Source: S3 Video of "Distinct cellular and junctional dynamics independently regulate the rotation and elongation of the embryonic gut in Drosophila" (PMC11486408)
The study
The authors film the hindgut epithelium, a single-layered tube, in living Drosophila embryos while it rotates and elongates, and test how changing particular genes affects tissue shape and cell behaviour.

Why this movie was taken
It follows single nuclei in embryos homozygous for shotgun R69, a null mutation in E-cadherin (a cell adhesion protein), for comparison with similar movies of wild type and of Myo1D overexpression. Grey/white is RedStinger, a nuclear marker expressed in the hindgut epithelium with Gal4-UAS. Green, yellow and blue circles were added by the authors; each colour marks one of three central columns of nuclei lined up along the anterior-posterior axis at 0 min. Single panel, confocal, viewed from the dorsal side from late stage 12; anterior is up. Focal depth was adjusted at each time point to follow the nuclei. Printed clock 0 to 60 min; 13 frames, consistent with the stated 5 min interval. No scale bar in these frames.

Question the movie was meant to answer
Do the marked nuclei change position relative to their neighbours over the hour, and if so, how and in which direction?

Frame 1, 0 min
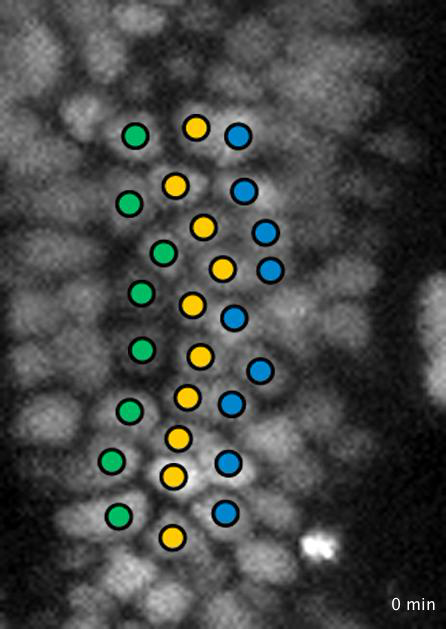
The embryonic hindgut is a single-layered epithelial tube, and at late stage 12 it is about to rotate, or has just begun, turning its symmetric bend toward one side while it lengthens. In wild type its cells are slightly chiral, and those in the dorsal wall slide leftward past their posterior neighbours, twisting the tube (PMC5997448). Myo1D, an unconventional myosin, sets that handedness. E-cadherin at adherens junctions couples each cell's actomyosin to its neighbours. Earlier work found that without it the cells are achiral and the hindgut rotates in a random direction or not at all (PMC5891590), so the mutant asks what becomes of ordered sliding. Some maternally supplied E-cadherin probably remains, which could help explain why a tissue is here to film.

The epithelium still holds together as a field of closely spaced nuclei labelled with RedStinger. In its dorsal wall, 27 marked nuclei form three neighbouring anterior-posterior columns, wavy and unevenly spaced but not intermixed. Nuclei on either side look dimmer and blurrier, probably because the wall curves out of focus. A compact, very bright body beside the posterior end, on the embryo's right if the view is not mirrored, may be a dying cell, but one frame cannot establish that.

RedStinger does not show junctions, so nuclear positions stand in for cell positions. These columns are the baseline: sliding of the wild-type kind should lean their anterior ends together toward the left, away from the bright body, whereas disordered movement should scatter them.

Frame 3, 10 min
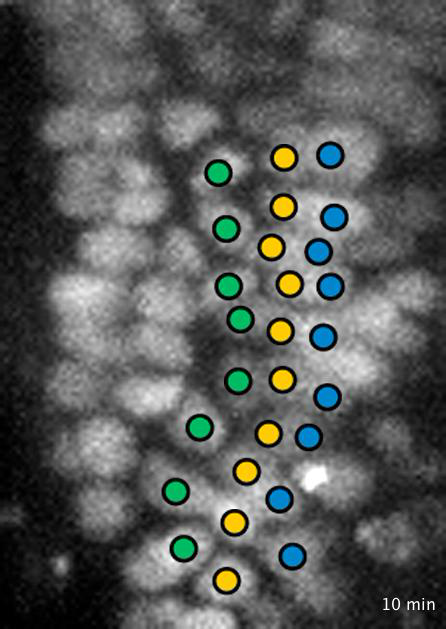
The mutant wall still moves mostly as a connected sheet. All 27 marked nuclei shift the same way, and the tube's flank comes into view behind them, so much of this is movement of the whole tube or embryo rather than cells passing one another. Against that shared motion, the anteriormost nuclei travel further sideways than the posterior ones, and all three columns gain about 3 to 5 degrees of tilt, with a bend in the posterior third. Their anterior ends lean toward the right, the side that carried the bright body. That is opposite to the leftward sliding of wild-type dorsal cells (PMC5997448), so it is not the normal twist starting. The wall bending or rotating is the simplest reading, although sliding in an unusual direction cannot be excluded in a mutant whose hindgut can rotate either way (PMC5891590).

The columns advance posteriorly by nearly equal amounts and do not mix. Individual nuclei do change spacing, and some kinks straighten, so local adjustment continues. Remaining maternal E-cadherin, or other adhesion, probably keeps neighbours attached.

A very bright body now lies beside the posterior part of the columns. It cannot be followed continuously from the earlier one, so it may be a separate dying cell, or debris carried by a macrophage.

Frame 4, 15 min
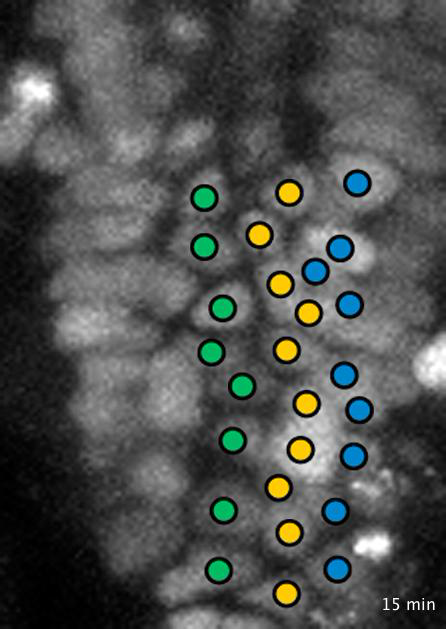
The sheet undoes most or all of the tilt it had gained: posterior nuclei swing far toward the flank beside the bright debris, while middle and anterior nuclei move less and several shift the opposite way. The posterior bend therefore straightens and the columns stand almost along the anterior-posterior axis. The return runs in the wild-type sense, anterior cells moving left relative to posterior ones, but it mainly cancels a lean of the opposite sense. A reversal within 5 min fits bending or rocking of the tube better than steady twist, although sliding that the cells fail to hold remains possible.

The cells also spread sideways, mostly at the anterior end, and close up slightly along the axis, opposite to the expected elongation. Changing focus on a curved wall could contribute. A few anterior nuclei jog between neighbouring columns, so local shuffling continues, but no column crosses another, and the marked cells probably remain attached.

Bright bodies and small fragments now surround the marked field on both sides, making dying cells or macrophage-borne debris more plausible, though their origin is not visible.

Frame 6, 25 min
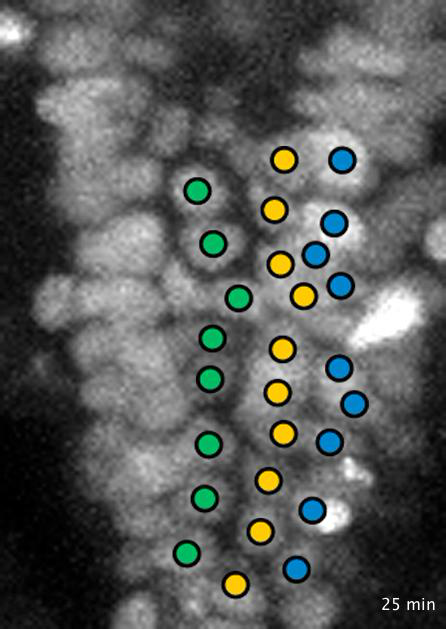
The sheet tilts again, in the same direction as at 10 min and so against the wild-type leftward sense. Posterior nuclei swing away from the debris-bearing flank while most anterior nuclei move less sideways, so each column turns by about 3 to 6 degrees. The central column and the one beside the opposite flank turn mostly after 20 min; the column nearest the debris turns mostly before. The curve is strongest in the posterior third. A lean that returns in the abnormal direction fits a rocking, bending tube best, although intermittent sliding of disordered handedness remains possible.

The middle column and the one nearest the debris also lengthen by about 6 to 7%, mostly by 20 min, as their posterior nuclei move further posteriorly while the anterior ends hold. After 20 min the whole marked sheet shifts anteriorly and stretches only slightly more. The third column shortens by about 3%, and the group ends only a little narrower. That resembles weak, uneven convergent extension at most, and curvature or refocusing could mimic it. One kink straightens, yet no column crosses another, so residual adhesion probably still holds neighbours together.

The large bright body beside the flank, only partly in view at 15 min, is elongated and pointed, which would suit a macrophage carrying labelled debris.

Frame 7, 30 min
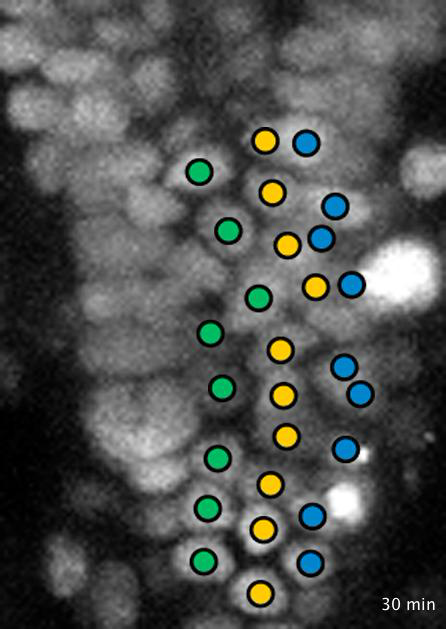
The mutant wall again fails to keep its tilt. Between their end nuclei, the middle column and the one nearest the debris turn back by about 6 to 7 degrees to nearly upright, and the third by less. Much of that comes from the anteriormost nuclei jumping away from the debris: lines through whole columns turn by only about 1 to 4 degrees. A second reversal within 5 min favours rocking or bending, or sliding that slips back, over steadily accumulating twist.

The tissue does lengthen. Anterior nuclei advance while most posterior ones retreat, stretching the columns by roughly 2 to 7%, and the group narrows, most at its anterior end. This strengthens the convergent-extension reading, though the surrounding nuclei look very different, so refocusing on a curved wall may contribute.

The sheet also deforms unevenly: the anteriormost nuclei of two columns swing away from the debris while several behind them shift toward it, sharpening a sideways step in the anterior half. Because neighbouring columns share this step, local shear or buckling is likelier than independent wandering. No column crosses another.

The pointed bright body has rounded up against the flank, consistent with a macrophage changing shape.

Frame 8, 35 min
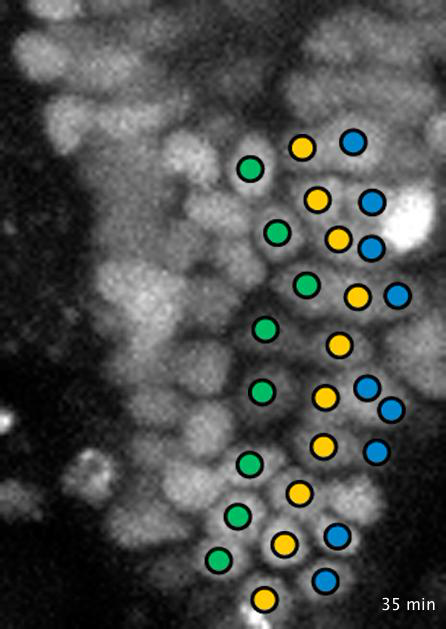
The mutant wall shifts as one toward the debris-bearing flank, and its anterior cells travel several times as far as its posteriormost ones. The columns, almost upright at 30 min, therefore lean again by about 4 to 5 degrees, in the same direction as at 10 and 25 min. Unmarked nuclei along the opposite flank come into clearer view, so the tube is probably rolling or drifting, more at its anterior end. The lean is again opposite to the leftward sliding of wild-type dorsal cells (PMC5997448), so the normal twist does not explain it, and after two reversals one step is weak evidence of lasting twist in either direction.

Midway along, the two middle nuclei of the column nearest the debris slip posteriorly past the central column by about half a nuclear width, and the two columns draw closer there. That is local neighbour shear, yet no column crosses. The debris-side column lengthens by about 5% while the others hold, so extension remains uneven. The shared sideways step partly relaxes, as expected of reversible buckling.

The large bright body, if the same one, moves anteriorly along the flank, from beside the fourth debris-side nucleus to beside the second and third, consistent with a macrophage outside the epithelium.

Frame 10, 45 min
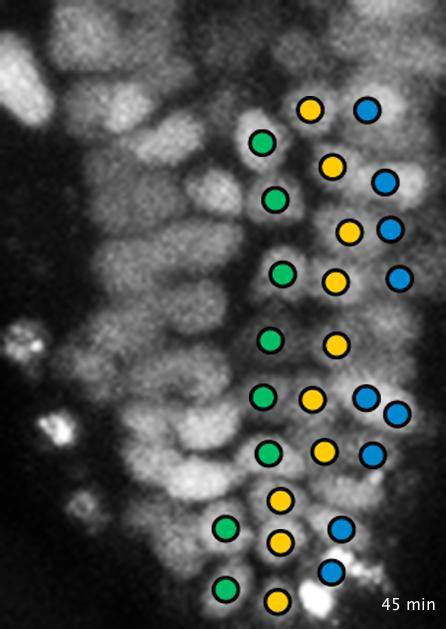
The mutant hindgut wall keeps lengthening but again does not keep its twist. The columns lean further until 40 min, then swing back by roughly 2 to 4 degrees, close to their 35 min tilt. This third reversal favours rocking or bending, or slippage that cells cannot hold, over steady chiral sliding.

Elongation is steadier: all three columns lengthen in both steps, by about 5% nearest the former debris flank, 9% centrally and 14% in the third. The marked strip narrows until 40 min and then widens again, so this stretch weakens my convergent-extension reading; axial stretching, or a curved wall flattening into view, fits better.

Neighbours do shift locally, mostly after 40 min. The third column's posteriormost nuclei slip posteriorly past the central column by up to about two thirds of a nuclear width as a gap opens ahead of them. The anterior sideways step largely relaxes while one sharpens posteriorly across neighbouring columns, suggesting shared buckling. No column crosses another, so residual adhesion probably persists.

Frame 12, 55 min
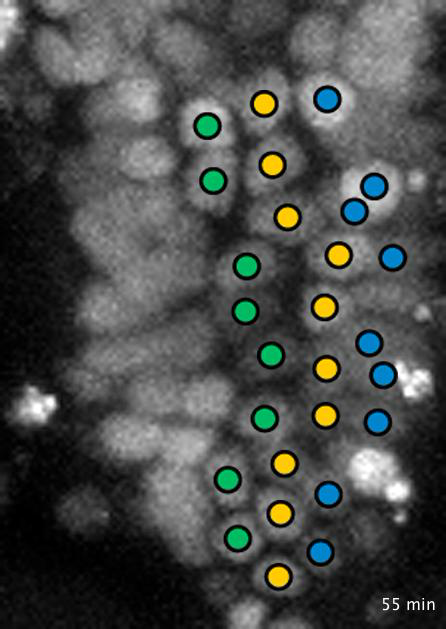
The mutant hindgut wall loses its earlier lean again, this time overshooting. Mostly after 50 min, the anterior cells swing away from the debris-bearing flank while the posterior cells shift sideways much less, so the columns turn back by about 4 to 9 degrees and two now lean the opposite way. This is the wild-type sense, anterior cells moving left relative to posterior ones, but it comes as an abrupt swing that first cancels an opposite lean and leaves little net tilt. It is concentrated at a step crossing the anterior half: the first three central nuclei shift by nearly one column spacing, the fourth much less. This could be sudden leftward sliding between cell rows or a fold in a bending wall, and nuclei alone cannot separate them.

By 55 min the columns are about 2 to 8% shorter as posterior cells move anteriorly, although two of them were still lengthening slightly until 50 min. The posterior slip of the third column largely reverses, suggesting elastic or externally driven deformation. Two debris-side nuclei crowd until they nearly overlap, possibly at different depths. Columns still do not intermix, consistent with residual adhesion.

At 50 min a bright body overlies the space between the central and debris-side columns posteriorly, more likely debris or a macrophage at another depth than a cell of the wall.

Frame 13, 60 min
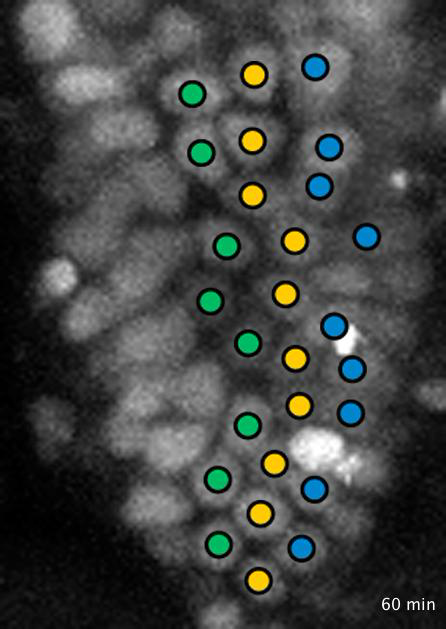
The mutant hindgut wall ends the hour without a stable shared twist. The whole sheet shifts away from the debris-side flank, most strongly midway along, but end-to-end tilt changes by only about 1 degree and the columns stay nearly upright. That pattern straightens a sideways bow, as bending or rolling would, and the posterior step relaxes.

The tissue stretches again: anterior cells advance while posterior cells barely move along the axis, lengthening the columns by about 6 to 9% and regaining what they lost by 55 min. Slight narrowing in the posterior half hints at weak convergence, but axial stretching or curvature could suffice.

The crowded debris-side pair separates, so that was transient. One third-column nucleus slips posteriorly past its central neighbour, yet the three columns never intermix. Residual adhesion probably still holds cells together, while weakened junctional coupling may prevent small slides from accumulating directionally.

Both bright bodies shift further than adjacent nuclei, fitting macrophages or debris at another depth.

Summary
The hindgut is an epithelial tube. In wild type its left-right rotation comes from chiral cells sliding leftward past their posterior neighbours (PMC5997448); E-cadherin mutant hindgut cells are reported to be achiral, with random or no rotation (PMC5891590). Here, without zygotic E-cadherin, the marked dorsal wall stays a connected sheet, probably through maternal E-cadherin or other adhesion. Its columns tilt by 10 min, straighten by 15, tilt by 25, straighten by 30, lean again by 35–45 and swing back by 55, ending near upright at 60 min. Each main lean is toward the embryo's right, against the wild-type sense, and each is undone. Repeated reversal fits rocking or bending of the tube, or sliding that slips back, better than steady twisting.

The wall does lengthen. Despite net shortening between 45 and 55 min, the columns end about 18–28% longer than at 0 min. Their average lateral spread widens by 15 min, then returns almost to its starting value, so convergent extension lacks net support; stretching or a curved wall flattening into view could suffice. Neighbours shift locally, but the columns never intermix.

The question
Yes, but without a consistent direction. The nuclei change spacing and slip locally past neighbours, yet show little sustained, shared sliding. Comparing 0 with 60 min, end-to-end tilt changes by about 6 degrees in the column farthest from the early debris, 4 in the central one and almost none in the third, with anterior ends leaning left, away from the early debris. In the companion wild-type tracking movie, the columns lean left by about 10 to 21 degrees over the same hour, and by 15 to 19 degrees with Myo1D overexpression. Per pair of successive nuclei, the anterior one moves left by about 0.29 and 0.33 of a nuclear spacing in those movies, against 0.06 here, which cannot be told from zero. The mutant's cells still move, and its tilt swings back and forth more than in either control. This fits a requirement for E-cadherin in giving sliding its direction, but it is one embryo per genotype, on a curved, refocused wall.

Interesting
1. The wall lengthens without net narrowing or lasting twist, so elongation may be separable from chiral sliding. The wild-type columns lengthen by about 27–35% and their strip narrows by roughly a tenth. In companion membrane movies the wild-type gut forms a rightward hook by about 60 min, while the mutant tube lengthens but stays nearly straight through 120 min. Moderately sure of the separation, unsure of the cause. Three-dimensional measurement of cell shape and neighbour exchange in several embryos of both genotypes would test it.

2. The debris-side column opens a gap between its fourth and fifth nuclei, clear by 30 min and widest at 45 min. An unmarked nucleus lies in or beside it from 40 min, but unmarked nuclei already flank that place by 10–20 min. A flank cell may be intercalating, or focus may simply reveal it. Low confidence; membrane-labelled tracking of all cells would decide.

3. Bright bodies and fragments surround the tube, and some overlie the space between marked columns at 50 and 60 min. They may be labelled debris, perhaps inside macrophages. Similar bodies, in similar numbers, appear in the wild-type and Myo1D tracking movies, so they do not show that lost adhesion costs survival; cell death is not reported within the wild-type hindgut during rotation (PMC5997448). Moderate confidence for debris, low for origin. Caspase and macrophage markers would test this.

